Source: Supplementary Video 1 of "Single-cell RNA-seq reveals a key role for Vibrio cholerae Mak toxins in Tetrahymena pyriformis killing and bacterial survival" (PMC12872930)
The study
The authors co-incubate the bacterium Vibrio cholerae with the bacterivorous ciliate Tetrahymena pyriformis, profile bacterial gene expression in single cells, and compare wild-type bacteria with deletion mutants and complemented strains.

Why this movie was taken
It is the wild-type condition, to be compared with a mutant and its complemented strain in other movies. Wild-type V. cholerae and T. pyriformis were kept together in artificial seawater without added nutrients at room temperature for about 5 h, then filmed (the methods give about 10^8 bacteria and 10^3 ciliates per mL). Single panel, phase contrast with transmitted light, greyscale, no fluorescent marker. The video is described as real time; 280 frames, frame interval not stated, no clock printed. Scale bar 25 µm. No structures are labelled.

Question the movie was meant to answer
What is the state of the T. pyriformis cells after about 5 h with wild-type V. cholerae, and does their shape, movement or integrity change during the recording?

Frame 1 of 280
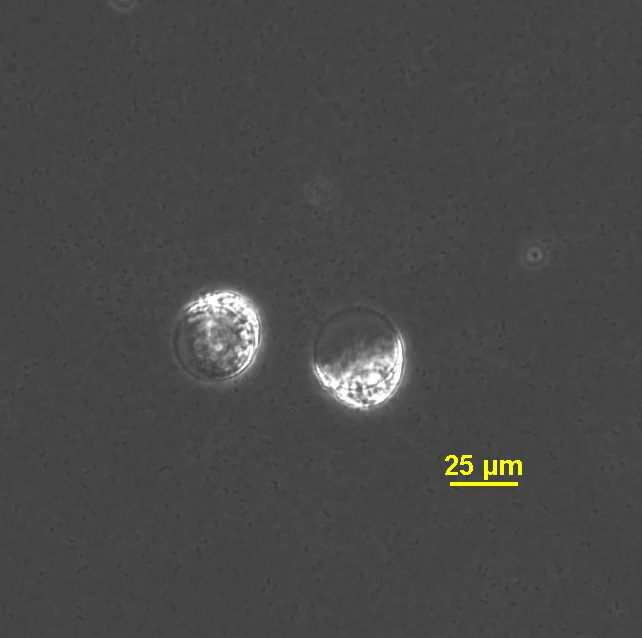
Two Tetrahymena pyriformis cells sit among many V. cholerae, the small dark rods around them. A healthy ciliate is a pear-shaped swimmer, roughly 50 µm long. Its microtubule-supported cortex holds that shape, rows of cilia drive it and sweep bacteria into the oral apparatus, food vacuoles digest the prey, and a contractile vacuole expels excess water. The experiment asks whether the prey survives this grazer or harms it; in other work, V. cholerae resists protists with secreted toxins, proteases and a type VI secretion system.

After about 5 h, both ciliates have lost their pear shape and become near-spheres about 32–36 µm across, so the cortex no longer imposes polarity. In the right-hand cell, granular, strongly refractile cytoplasm is packed into one side, while a smooth, clear compartment fills nearly half the cell; the left-hand cell has a smaller clear zone at one edge. The clear space is probably watery fluid, in a giant vacuole or beneath a lifted surface membrane, suggesting failed water and ion control. Toxin-induced membrane leakage could cause this, but osmotic stress from the seawater is an alternative that the mutant comparison should help test. Both outlines still look continuous, so neither cell has visibly burst. One frame cannot show whether cilia still beat.

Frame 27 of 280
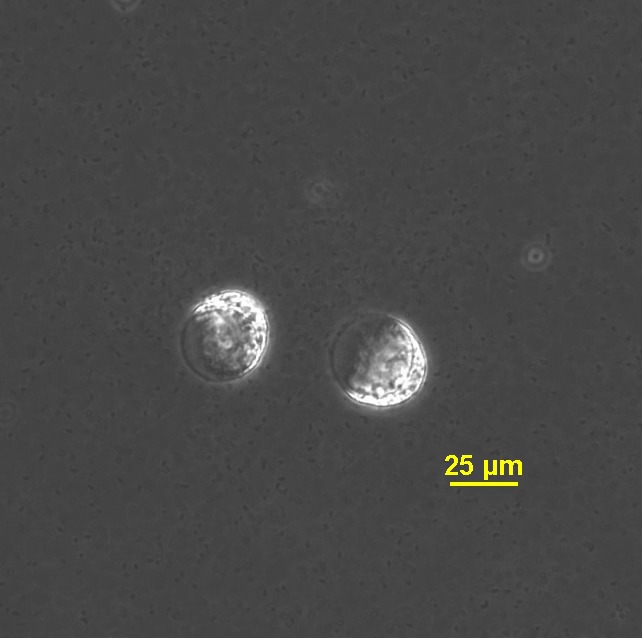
The right-hand ciliate is turning and creeping, but it makes no directed swimming run. Its granular cytoplasm and clear compartment swing round together by roughly 45°, mostly in the second half of the interval, while the cell shifts about 8 µm away from its neighbour. Because the two regions turn as a unit, the clear space is probably part of the cell body and not a shading effect, although cytoplasm sliding inside a stationary envelope could look similar.

The left-hand cell shifts only 2–3 µm in the same direction and keeps its orientation. Shared fluid drift may therefore contribute, but it does not readily explain rotation in one cell only. Weak, uncoordinated ciliary beating is a plausible cause, though no cilia are resolved. Healthy Tetrahymena swim hundreds of micrometres per second, so in a real-time film this would be severe loss of propulsion. Both cells stay rounded with continuous outlines, so neither has lysed.

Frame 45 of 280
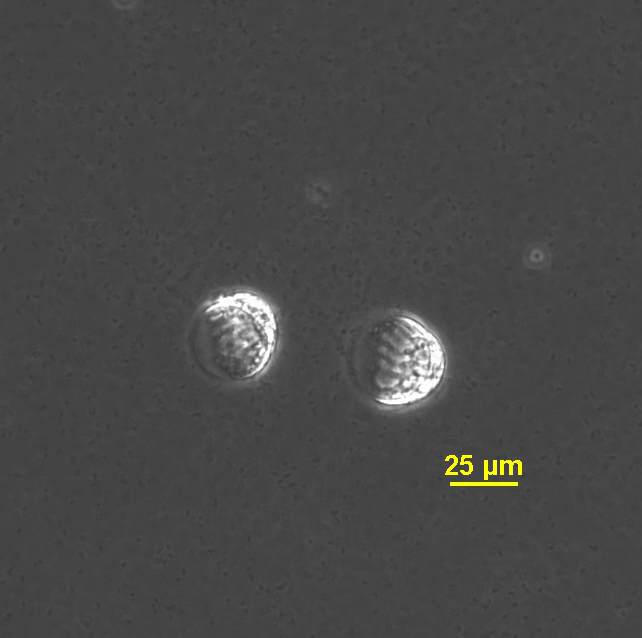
Both ciliates are now turning in place, so some motility may survive although neither can swim off. The right-hand cell keeps rotating in the same sense, swinging its granular cytoplasm round by roughly another 30° and creeping about 7 µm further in the same direction. The left-hand cell shifts about 3 µm and changes little until the end, when its surface pattern and clear zone reorient quickly, probably as it rolls. Out-of-focus bodies nearby stay put, which rules out stage drift, but the suspended bacteria drift 1–2 µm the way both ciliates creep. Weak fluid flow therefore probably carries the cells part of the way, although it is too slow and too uniform to explain the right-hand cell's rotation by itself.

As the right-hand cell turns, parallel bands appear beside its clear zone, about 4–5 µm apart; similar bands, already faintly present on the left-hand cell, become clearer. That roughly fits Tetrahymena's ciliary rows, so part of the cortex may still be organised, though folds at the compartment boundary could look alike. The clear compartments persist, and their thin, faint edges remain traceable, so neither cell has visibly burst.

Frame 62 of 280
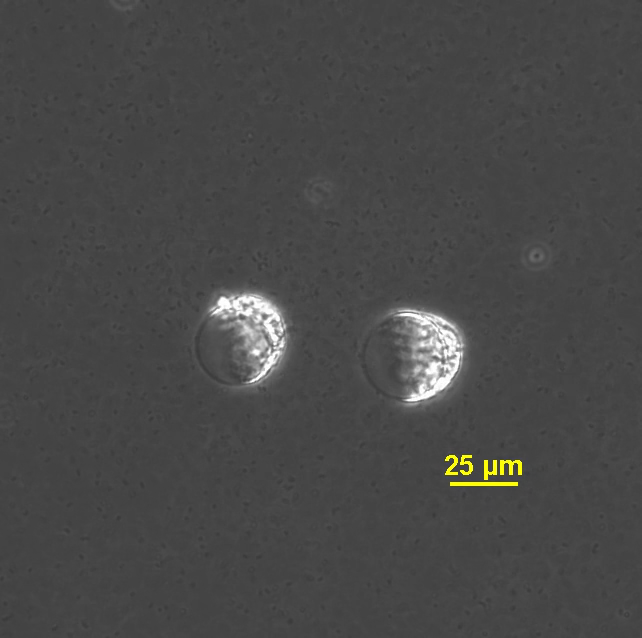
Both ciliates keep rolling slowly, and the new view suggests that a giant fluid-filled vacuole has pushed most of their cytoplasm aside. In each cell a smooth, sharply edged, nearly spherical compartment now shows on one side, while the refractile cytoplasm forms a crescent-shaped cap opposite. A curved inner line beneath the cap probably marks the compartment's far boundary. This favours an internal vacuole over a locally lifted surface membrane, although some sharpening may be focus. An overfilled contractile vacuole or fused food vacuoles could produce it; the movie cannot tell which.

The left-hand cell's clear zone looks larger, but its diameter hardly changes, so rolling explains this better than rapid swelling. A small refractile knob becomes prominent at the end of its crescent, either turning into view or an early surface bleb. The right-hand cell creeps another 6 µm or so, mainly in the second half, while nearby bodies stay put. Neither cell has ruptured.

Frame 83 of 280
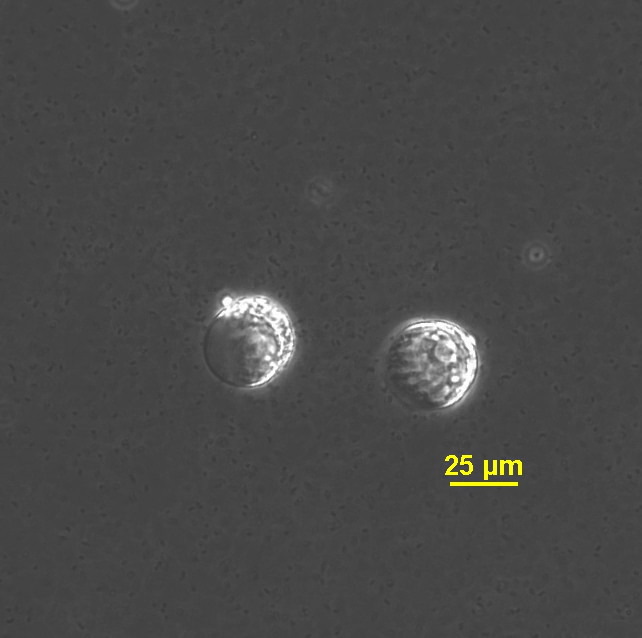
The right-hand ciliate is still rolling, mostly in the first half of the interval, and brings its organelle-rich cytoplasm round to face us. The clear compartment shrinks to a dim margin, but the cell keeps nearly the same diameter, so the vacuole has probably turned out of view without emptying. The turn reveals a ring-shaped body about 8 µm across that persists once visible, plausibly a food vacuole, though the contractile vacuole, nucleus or oral apparatus could also fit. Several parallel bands now run from the granular cytoplasm across the face of the cell, modestly favouring preserved ciliary rows over boundary folds.

The left-hand cell barely turns, and its refractile knob now projects as a rounded bead. This makes a surface bleb more likely, perhaps where the membrane has come loose from the cortex, although an adhering particle remains possible. A smaller bump also appears at the right-hand cell's edge. The cells creep about 3 and 7 µm, left and right respectively, and neither bursts.

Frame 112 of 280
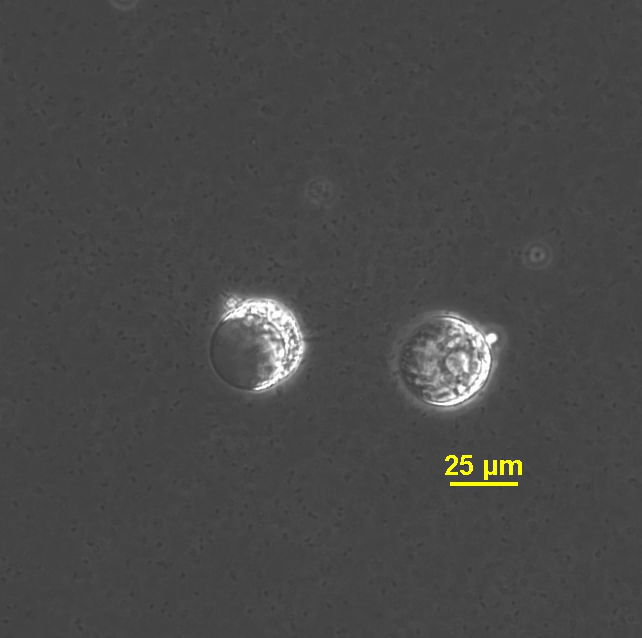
The two ciliates' surface beads now change in opposite ways. On the right-hand cell, the small edge bump rises into a rounded refractile bead, mostly in the first half of the interval, and ends on what looks like a narrow neck. This fits a bleb being pushed out where membrane has lost its cortical support, although continued rolling could bring an existing bead into profile. On the left-hand cell, the bead dims in the second half, leaving a pale, granular tuft with fine threads. That bleb may have leaked or broken up, but tilting out of focus could look similar; the cell itself has not burst.

Hair-like lines about 5–7 µm long, faint before, become clear at the left-hand cell's opposite edge. Their length suits cilia, and they differ in angle and curvature between successive frames, so they are at least flexible; a regular beat is not resolved, and bacteria jostling past could also bend them. The right-hand cell's ring-shaped body persists while shifting as the cell turns slightly. Both cells creep only about 3–5 µm and keep their size, and the left-hand vacuole remains, so any damage here is local.

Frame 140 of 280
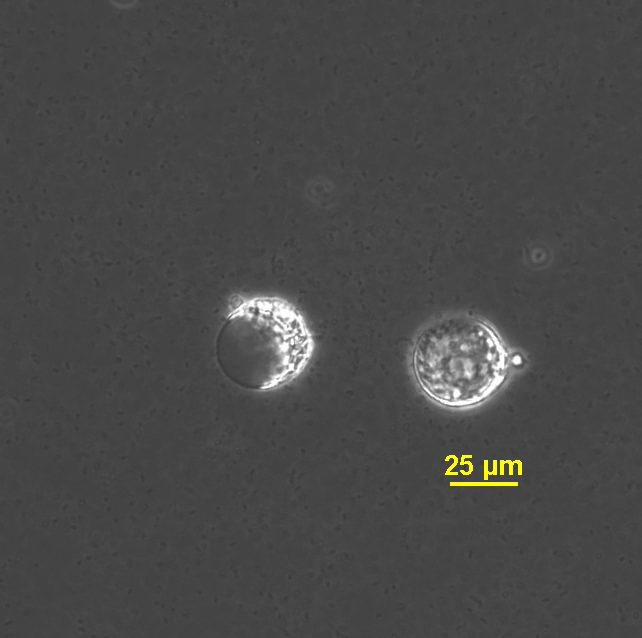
The right-hand ciliate is probably losing local control of its surface. Its bead now stands about 2–3 µm farther from the cell centre, joined by a narrow neck to a pointed base. The neck lengthens mostly in the first half of the interval while the bead stays compact, which fits a bleb pulled or pushed out where membrane has come away from the cortex. The cell also turns about 25°, then nearly pauses before a final small step, so part of the lengthening could be the stalk rolling into profile. A reorienting body pole or extruded material could also produce the taper.

The left-hand cell's pale tuft now resolves into a rounded vesicle about 5 µm across, which weakens my earlier suggestion that this bleb had leaked or broken up; tilt or focus explains that change better. Its hair-like lines persist, supporting surviving cilia, and its vacuole is unchanged. Creep is again only about 3–5 µm, and neither cell bursts.

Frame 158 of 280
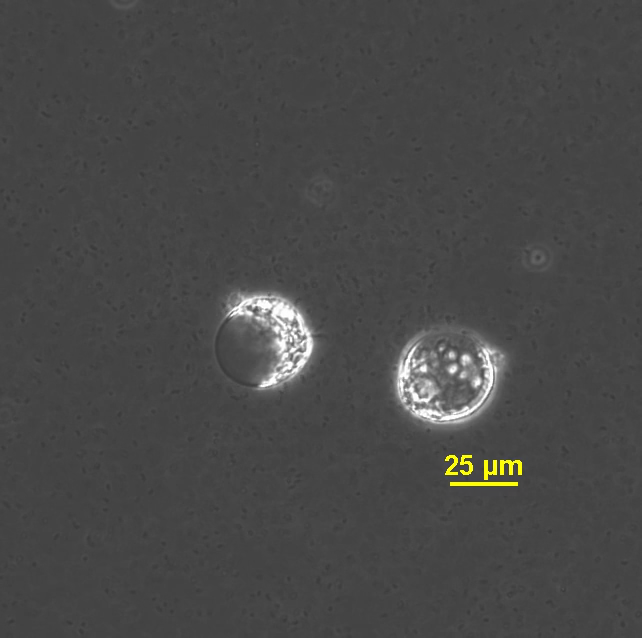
The right-hand ciliate tilts abruptly in the first few frames of the interval and then keeps rolling, while its neighbour almost stalls. Within about four frames the banded surface gives way to several refractile bodies, about 2–4 µm across, and the roll carries the ring-shaped body from near the cell's centre toward its edge. The neighbour and the nearby bodies look unchanged over those frames, so this cell itself turned or moved in depth. The refractile bodies are plausibly small food vacuoles, lipid droplets or other storage granules. They look discrete, so this cytoplasm has not obviously broken down. The cell creeps about 7 µm with no directed run, changing course to move roughly at right angles to its earlier path. The bacteria's slow drift turns the same way, so weak flow probably helps carry it, but their drift of only about 1 µm and the neighbour's near-stall leave room for some remaining ciliary push.

Its bright bead turns into a pale, thin-walled vesicle by mid-interval, then a faint tuft, and its neck is no longer distinct. The bleb could be leaking, but the tilt and its change of depth explain this at least as well, so the earlier neck lengthening may have been partly a matter of viewing angle. The left-hand cell's vesicle blurs too, although that cell hardly moves. Its vacuole and hair-like lines persist. Neither cell bursts.

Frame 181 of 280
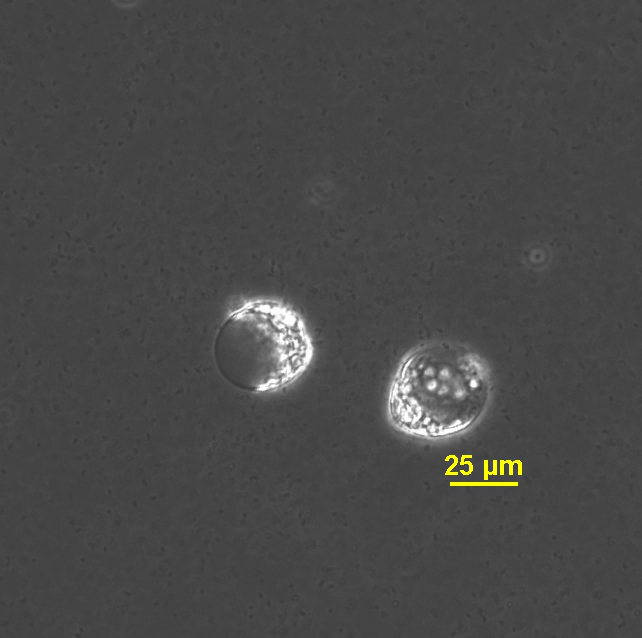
The right-hand ciliate rolls on a little further, and its outline becomes less round. One side flattens and a blunt corner forms beside the densest cytoplasm, building gradually through the interval, mostly after its first third. A roll that brings an asymmetric pole into profile explains this most simply, though uneven cortical support could also deform the cell. There is no return to a pear shape.

The refractile bodies keep almost the same arrangement as they shift together, so they are probably held in structured cytoplasm and not floating loose in a leaking cell. The ring-shaped body reaches the cell's edge and blends into the bright granules there. The pale tuft, which had projected beyond the edge, now lies largely over the cell's face. It therefore seems to turn with the surface, which favours rolling over leakage as the reason the bleb's appearance changed.

This cell creeps about 5 µm, while its neighbour shifts only 1–2 µm and keeps its large vacuole and crescent of cytoplasm. Neither bursts.

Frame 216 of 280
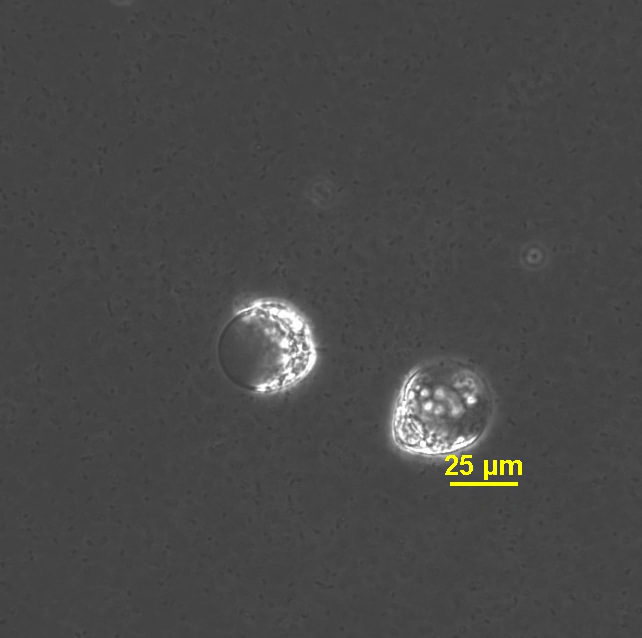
The right-hand ciliate now creeps more than it rolls. It shifts about 6 µm gradually, while its refractile bodies keep their arrangement and slip about 2–4 µm across its face toward the dense cytoplasm, about half of it in the first quarter of the interval. The surrounding bacteria drift about 2 µm in the same direction, so weak flow probably contributes. Its neighbour moves only about 1 µm, so uniform drift alone does not explain the creep; weak, uncoordinated cilia could add to it, or the neighbour could be held to the glass.

The small roll carries the pale tuft farther inward and widens the clear margin beyond it, supporting the tuft's attachment to the surface. It probably also brings part of the fluid compartment back into view, since the cell's diameter barely changes. An oval outline re-emerges within the dense cytoplasm, so the ring-shaped body had probably been obscured there rather than lost. The blunt corner persists, but with so little rotation this cannot separate true deformation from viewing angle.

The left-hand cell keeps its vacuole, cytoplasmic crescent and faint hair-like lines. Neither cell bursts or recovers its pear shape.

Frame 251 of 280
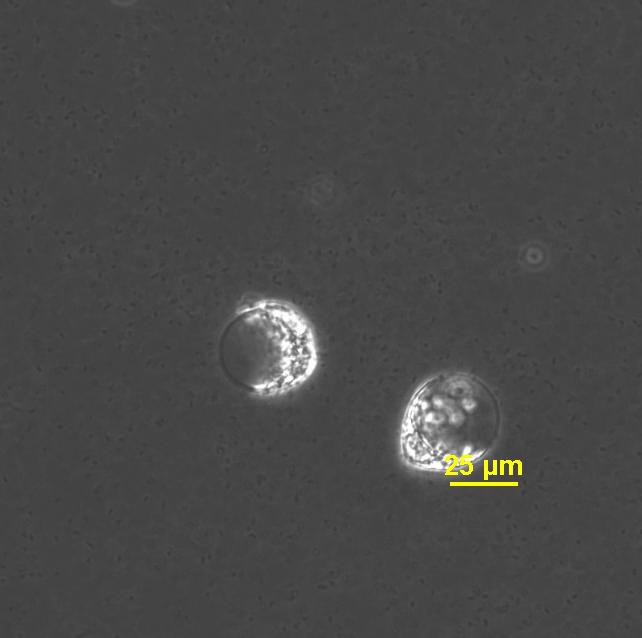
The right-hand ciliate now shows the same layout as its neighbour: a large, near-spherical fluid compartment with most of the refractile cytoplasm squeezed into a thick crescent. A smooth, thin compartment edge sharpens gradually, and a curved inner line separates it from the crescent. Together they suggest a vacuole roughly 30 µm across in a cell about 36 µm wide. Slight rolling or focus change explains this better than new swelling, since the cell's overall size hardly changes. The refractile bodies still lie over the compartment's face, probably in a thin cytoplasmic layer stretched around it.

The blunt corner persists within the crescent, so it may be where displaced cytoplasm piles up beside the vacuole, not a recovering cell pole. The oval body shifts slightly toward that edge and blends into the granules.

This cell creeps about 6 µm, while its neighbour moves about 1 µm and keeps its vacuole; the neighbour's surface vesicle becomes somewhat clearer. Neither cell bursts or resumes swimming.

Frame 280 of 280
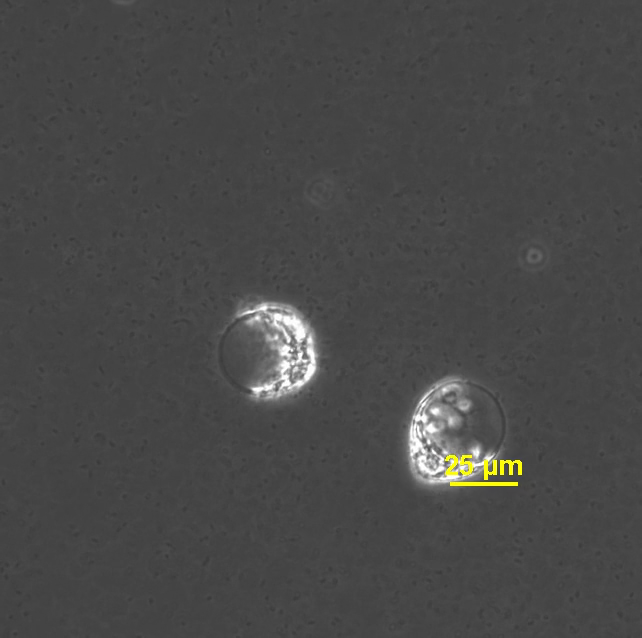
The right-hand ciliate is still turning slowly, and its cytoplasm stays gathered in a blunt corner beside the giant vacuole. The cell measures about 35 µm by 41 µm, longest through that corner, and keeps these dimensions through most of the interval while the long axis swings round by about 10°. It is therefore turning rather than stretching, swelling or recovering a pear shape. The vacuole stays about 28–30 µm across with a smooth edge, and the refractile bodies slip about 3–4 µm toward the crescent as the cell turns. The oval body persists within the corner. The cell creeps only about 3–4 µm.

The left-hand ciliate moves about 1 µm. Its cytoplasmic side looks slightly flatter, probably from a small tilt, while its vacuole, about 28 µm across, its surface vesicle and its faint hair-like lines remain.

The recording thus ends with two rounded, vacuolated ciliates that do not swim but have not lysed. That fits disturbed water balance with partial cortical survival. In the companion recordings, ciliates kept in the same seawater with bacteria lacking the toxin gene makA stay pear-shaped and swim, and a ciliate with the complemented strain is again round with a giant compartment. Seawater alone is therefore an unlikely cause, and a makA-dependent effect is the better explanation, although this movie does not show the toxin acting.

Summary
Healthy *Tetrahymena* hold a pear shape with a microtubule-supported cortex, swim by coordinated cilia, digest bacteria in food vacuoles and expel water through a contractile vacuole. After about 5 h with wild-type *V. cholerae*, both ciliates have already failed in shape and swimming at frame 1. They are rounded, about 32–38 µm across, with a clear fluid compartment beside refractile cytoplasm. From frame 62 this looks most like a giant vacuole, about 28–31 µm across, pushing the cytoplasm into a crescent. Its size is steady wherever its edge can be measured, so it is not visibly filling or emptying. The right-hand ciliate rolls and creeps throughout, ending about 45 µm from its start, with an abrupt tilt just after frame 140. The left-hand one moves about 20 µm, mostly before frame 140, then nearly stalls. The bacteria drift slowly in the same directions as the cells, so part of this creep is probably passive. Each cell shows a bead or vesicle at its surface, first in the left cell (frame 62), then the right (frames 112–140). Discrete bodies inside the right-hand cell shift together as it turns (frames 158–280), so its cytoplasm probably remains structured. Neither cell bursts or recovers. No frame interval is given, so durations and speeds are unknown.

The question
Both ciliates are rounded, vacuolated and not swimming, but intact. That state is present at frame 1 and clearest at frames 140, 181 and 280. Movement is limited to rolling and creeping, which one cell largely loses after frame 140. Outline changes are small: the right-hand cell's blunt corner (frames 181–280) is probably mostly viewing angle, and its outline is steady at about 35 by 41 µm near the end. The left-hand cell's growth from about 32 to 35 µm, mostly before frame 140, is more likely tilt than swelling, because its vacuole stays about 28 µm across from frame 55. Integrity holds apart from possible surface blebs.

The companion movies supply the comparison. With bacteria lacking *makA*, in the same seawater and for the same time, the ciliates are pear-shaped, about 42 by 23 µm, have no giant compartment and typically cover about 3.5 µm per frame, against about 0.16 µm per frame of net movement here. With *makA* restored, the one ciliate shown is again round and dominated by a giant compartment. This argues against seawater alone and for a *makA*-dependent effect, though few cells are shown. The authors call this outcome killing; this movie shows loss of shape and swimming, not lysis, and it cannot show when damage began or whether the cells are dead.

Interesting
1. The giant vacuole could be a contractile vacuole that fills but cannot empty, fused food vacuoles, or toxin-driven vacuolation. In mammalian cells, MakA induces vacuoles and enters partly by macropinocytosis [PMC8009392], and *V. cholerae* cytolysin also causes vacuoles [PMC4549754]. A rough estimate puts a rounded cell at about twice the volume of a control pear, and the vacuole alone would account for the excess. I am fairly confident of a vacuole, but not of its origin. Seawater would be expected to draw water out of a freshwater ciliate, so simple osmotic swelling fits poorly. Ingested dextran, a contractile-vacuole marker and filming from the start of co-incubation would separate these.

2. The surface vesicles may be membrane lifting off a weakened cortex, or extruded material. Confidence is moderate to low, because rolling and changes of depth alter their appearance. A membrane dye, tubulin label and propidium iodide in a confocal time series would show their origin and any leakage.

3. Hair-like lines 5–7 µm long on the left-hand cell change angle between frames, so cilia probably persist, but no regular beat is resolved. The right-hand cell outruns the bacterial drift, which leaves room for weak, uncoordinated beating, while its neighbour may be stuck or fully immobile. Confidence is low. High-speed imaging with tracer beads, plus ATP and calcium measurements, would test this.

